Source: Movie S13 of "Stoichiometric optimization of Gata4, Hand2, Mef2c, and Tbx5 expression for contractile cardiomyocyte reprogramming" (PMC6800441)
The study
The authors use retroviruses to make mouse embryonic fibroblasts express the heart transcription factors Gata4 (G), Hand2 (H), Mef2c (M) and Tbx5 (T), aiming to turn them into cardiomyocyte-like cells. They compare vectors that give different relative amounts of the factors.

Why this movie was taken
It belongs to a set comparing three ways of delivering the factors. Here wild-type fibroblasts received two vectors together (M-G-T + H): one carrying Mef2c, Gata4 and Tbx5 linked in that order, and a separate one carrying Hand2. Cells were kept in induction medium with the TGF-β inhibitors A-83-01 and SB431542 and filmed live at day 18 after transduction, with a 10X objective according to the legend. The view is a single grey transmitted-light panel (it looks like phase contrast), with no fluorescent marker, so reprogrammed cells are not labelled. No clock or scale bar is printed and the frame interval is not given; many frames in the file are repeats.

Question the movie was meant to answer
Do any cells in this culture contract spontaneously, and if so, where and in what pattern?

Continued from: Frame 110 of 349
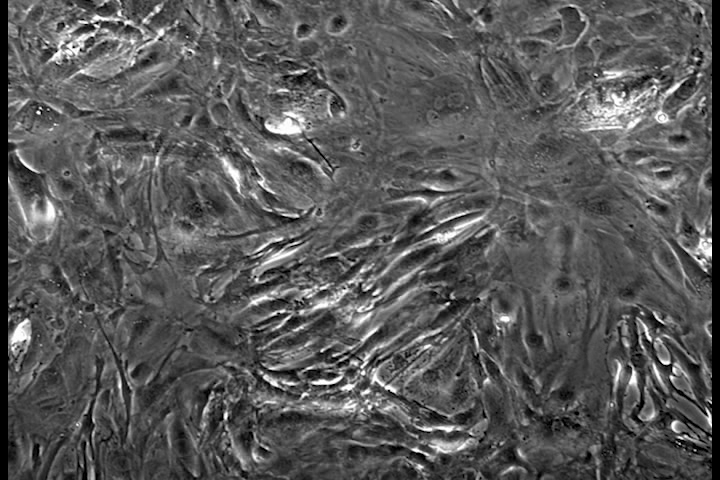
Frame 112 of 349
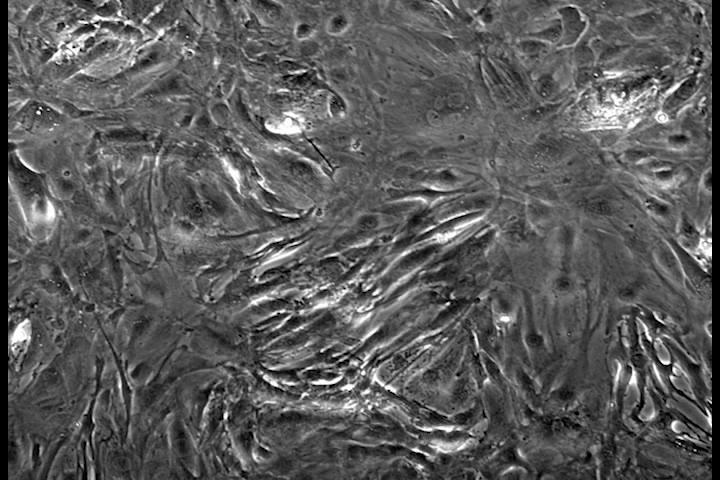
The mid-bundle spindle cells beat again, pulling along the bundle toward the junction, and the granular cell next to the bright rounded body reaches full contraction at the same time. The bright granular cell on the far edge of the thin cells is also near its peak. The mid-bundle focus has kept a spacing close to fifteen frames for most of its beats, which makes it the quickest of the clear foci.

The flat cell, the refractile cluster and the other parts of the bundle are at rest, so the mid-bundle pull is again local. The thin spread cells beyond the spindle tips show no stroke: the faint stretch of the grainy nuclear region is within what the slight jitter of the field and low contrast would give. The active spindle cells evidently do not move these neighbours enough to see.

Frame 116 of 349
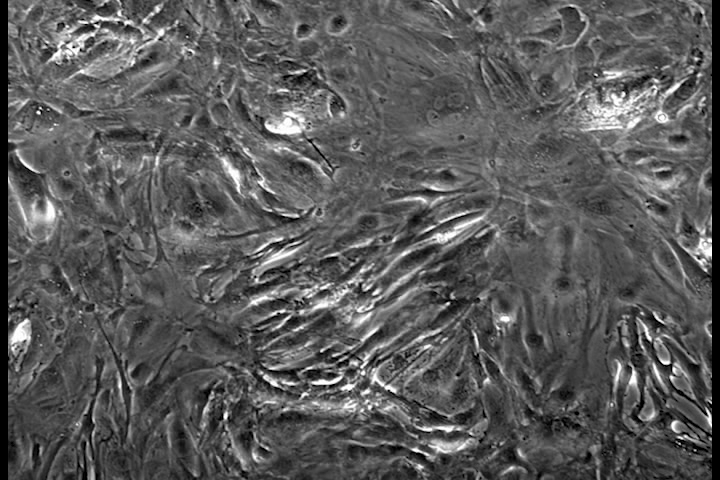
The bright granular cell on the far edge of the thin cells lets go abruptly again, and the granular cell next to the bright rounded body is halfway through its recoil. The mid-bundle spindle cells remain shortened, and the clump of refractile cells past the striated flat cells has begun another of its slow strokes.

The flat cell beside the bundle stays relaxed, as expected so soon after its third beat, and the refractile cluster is resting too. The thin spread cells beyond the spindle tips keep their nuclei and granules in place, and the tips hold their attachments, so beating cells and apparently passive ones continue to share one sheet. The passive cells could be fibroblasts, or partly reprogrammed cells that lack pacemaking, calcium release or organised sarcomeres; their stillness alone cannot separate these.

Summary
Mouse fibroblasts carrying Mef2c, Gata4, Tbx5 and separately delivered Hand2 form a confluent, mixed sheet in which many cells beat spontaneously. Small, repeated pulls with full recoil occur in at least three parts of the central spindle bundle, in the cells beyond its lower end, in the broad flat cell beside it and that cell's curved neighbours, in a distant refractile cluster, in two separate granular cells and in a refractile clump past the striated flat cells. A reprogrammed cell needs depolarisation, calcium release and organised sarcomeres to do this; its attachments then help restore its length. The thin spread cells beyond the bundle's tips show no beat.

The file is one clip of 116 frames played three times, with about forty different images in each pass. Frames 117 to 349 therefore add no independent beats. Real time is not given.

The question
Yes: cells contract spontaneously, in scattered foci and without a common rhythm. In one pass the mid-bundle cells beat about eight times, the bundle half away from the junction, its lower flank and the bright granular cell beyond the thin cells about six times each, the other granular cell seven, the refractile cluster five, and the flat cell three (around frames 31, 67 and 104). Cells within the refractile cluster move together, but neighbouring parts of one bundle run at different periods, roughly fifteen and twenty frames, so they drift in and out of step. Bundle strokes lie along its long axis. In the flat cell the nuclear region and pale cytoplasm draw together and then return.

The whole sheet never beats as one. The junction and spindle tips hold still apart from a slight jitter shared by the entire field. The companion 20X movie of this condition appears to show the same bundle and also shows it moving, which supports the reading. With an image renewed only about every three frames, very brief beats or exact phases could be missed.

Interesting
First, aligned neighbours within one bundle keep different rhythms. In heart muscle, gap junctions normally join cells into one electrical unit (PMC8465208). Here coupling may be weak, or unreprogrammed cells may separate the beating ones. I am fairly sure of the asynchrony and unsure of the cause. Voltage or calcium mapping with connexin 43 staining and a gap-junction blocker would test it.

Second, beating and silent cells sit side by side. With two co-delivered vectors, earlier work found only about half of cells expressing both reporters (PMC6482135), so some silent cells may lack Hand2 or the other three factors. Confidence is low, because no factor is visible here. Staining the filmed cells for all four factors and α-actinin would test it, and comparison with the single four-factor vector would show whether linking Hand2 makes beating more uniform.

Third, all three beats of the flat cell coincided with or just followed a beat of the distant refractile cluster, which also beat twice without it. A weak conducting path is possible, but three coincidences in one short clip are little evidence. A longer recording with known timing, and pacing or ablation of the cluster, would decide.

